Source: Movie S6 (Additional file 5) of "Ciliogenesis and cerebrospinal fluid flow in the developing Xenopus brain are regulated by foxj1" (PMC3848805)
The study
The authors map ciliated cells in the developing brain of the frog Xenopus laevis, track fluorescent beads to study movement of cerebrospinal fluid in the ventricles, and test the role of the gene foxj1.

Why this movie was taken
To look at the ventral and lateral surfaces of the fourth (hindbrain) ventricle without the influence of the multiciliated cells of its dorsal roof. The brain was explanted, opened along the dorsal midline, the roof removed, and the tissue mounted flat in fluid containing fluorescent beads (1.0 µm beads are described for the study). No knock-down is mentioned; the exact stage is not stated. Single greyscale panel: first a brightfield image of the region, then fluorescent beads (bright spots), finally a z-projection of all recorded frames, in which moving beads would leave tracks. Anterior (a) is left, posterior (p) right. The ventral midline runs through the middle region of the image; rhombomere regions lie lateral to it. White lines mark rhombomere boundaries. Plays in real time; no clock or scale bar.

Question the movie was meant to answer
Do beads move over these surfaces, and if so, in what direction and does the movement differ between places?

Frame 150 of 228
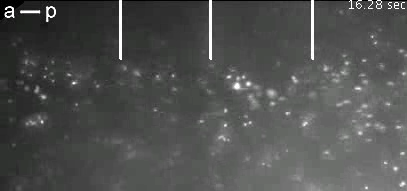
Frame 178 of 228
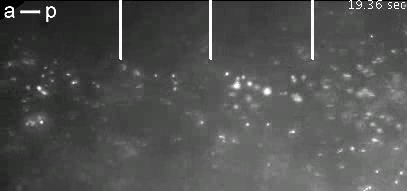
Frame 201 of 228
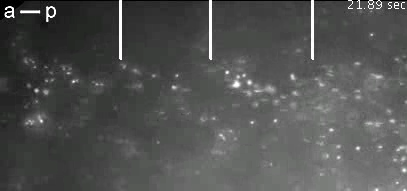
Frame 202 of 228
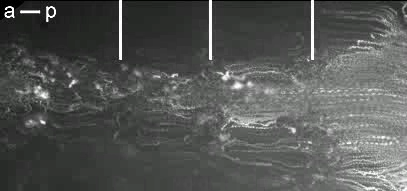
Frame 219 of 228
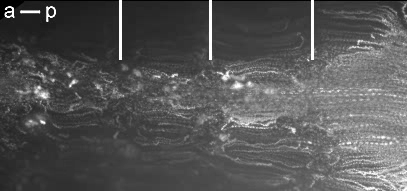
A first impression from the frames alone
Looped, tangled tracks at the boundary give way abruptly to straight dotted tracks behind it. In the close-up, the lateral zone next to the boundary holds short curled and loop-like tracks, and long parallel dotted tracks begin a short distance posterior. This could mark small surface eddies, beads handed between cilia with mixed polarity, or a patch of slow fluid where random motion dominates. The sharp start of ordered flow suggests a local change in the surface rather than smooth viscous decay, although beads rising into focus could imitate it.

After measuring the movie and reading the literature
Tangled tracks mark fast flow at hindbrain boundary
At one boundary in one opened frog hindbrain, the curled marks come from a minority of slow, bright, wandering beads, while most tracked beads pass the same place quickly and nearly straight, in line with the authors' statement that flow is interrupted and restarted at these boundaries.

The roofless hindbrain was filmed to see whether its ventral and lateral walls move fluid unaided. The authors state that lateral flow is interrupted and re-initiated at rhombomere boundaries, which carry elongated cilia. What is missing should be said first: this is one explant at one focal height, cilia were not filmed, and neither other movie is a roofless explant. Cause is therefore untested.

The curled marks at the last boundary are in the bead frames, not only in the final still. They were made at different times, one in frames 180-187, another mainly in 193-201, others in 152-157 and 76-87; the first two appear to be one wandering bead. A real excess of bent tracks remains: 11 of 47 in the zone against 5 of 84 upstream and 8 of 224 downstream. That speaks against dismissing the picture as a display effect.

Loops were not found: 0 of 35 and 0 of 47 tracks by two linkers. When I planted looping beads in the pixels, 58 of 72 and 34 of 72 were recovered, so common in-plane eddies are unlikely but rare or dim ones could be missed.

The zone is not simply slow. Without linking, the moving component of the lateral stream rises from 3.6 px/frame at x 232 to 7.3 at 312 and falls to 4.2 at 376. The mirror side also peaks, at 6.3 near x 296, and the midline does not. So a local change at this boundary is supported, but it is gradual. The first two boundaries are unresolved, so this holds for 1 of 3 boundaries.

Why the tangle? Bent beads are slow and bright (1.9 px/frame, amplitude 40), straight ones fast and faint (5.2, 16). I infer that a maximum projection turns the former into ribbons and nearly hides the latter. Removing bent tracks erased three hooks but left parts of others, so this is the main account and not the whole one. Focus, clumped beads, or recirculation out of the plane may add to it.

All ten figures were opened; none plots this movie's tracks. The nearest paper is the source, which already states the break and restart. What is left is a detail: a speed profile at one boundary and the identity of the curled marks. Boundary cilia as the cause of the peak is an inference I put at 60%.

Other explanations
Closed in-plane eddies: 0 of 35 and 0 of 47, with 58 of 72 and 34 of 72 injected loops recovered. Common in-plane loops unlikely; rare, dim or vertical ones not excluded. 10%.
Slow patch dominated by random motion: the moving component is fastest here, against it. For it: a minority moves at 1.9 px/frame, so a slow thin layer at another height is possible. 10%.
Mixed ciliary polarity: pooled backward component near zero at x 308-332 (-10 to 3 at 296-320, -27 at 332, below background). Single beads go sideways or briefly back. Untested at the surface; 10% as a contributor.
Focus: amplitude rises from 15 to 39 behind the zone with nearly unchanged width (1.42 to 1.40 px); on the mirror side amplitude rises and width falls (1.50 to 1.42). Probable contributor to the sharp look.
Crossings of separate beads: explains the tangle as a whole, not the individual hooks, which are single-bead bends.
Larger or clumped beads: bent beads are brighter, so aggregates could move differently; not separable here.

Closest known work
PMC3848805 (source, opened): same movie; states that lateral flow breaks and restarts at boundaries. Left as new: only the speed profile at one boundary and the finding that curled marks are slow bright single beads; both are details of that statement.
PMC7616087 (opened, passages): ciliated bundles in Xenopus skin act as local vortices seen from the side; different tissue, no boundary.
PMC3350447 (opened, passages): bead flow in living Xenopus ventricles; no rhombomere pattern in the passages returned.
PMC7731788 (opened, passages): large-scale flow fields by OCT; no rhombomere pattern in the passages returned.

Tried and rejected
My first draft said that no loop could be missed because 200 of 200 ideal loops were found; injection into the pixels showed 58 of 72 and 34 of 72, so I narrowed it. I also called the zone the fastest lateral place as if for boundaries in general; testing all three shows it at one only, with too few moving pairs at the first (1 at x 120) and wide intervals at the second (5.3 [3.6-7.8]). A 2-pi turning threshold missed my synthetic loop and was lowered to 4.4 rad. Raw tortuous counts at the first two boundaries (27 of 35, 25 of 46) are mostly fragments of stuck beads and were not used as replication, nor as evidence against. Neutral tracking breaks fast tracks, and the flow-prior linker favours straight ones, so both are given. Searches covered titles and abstracts only.

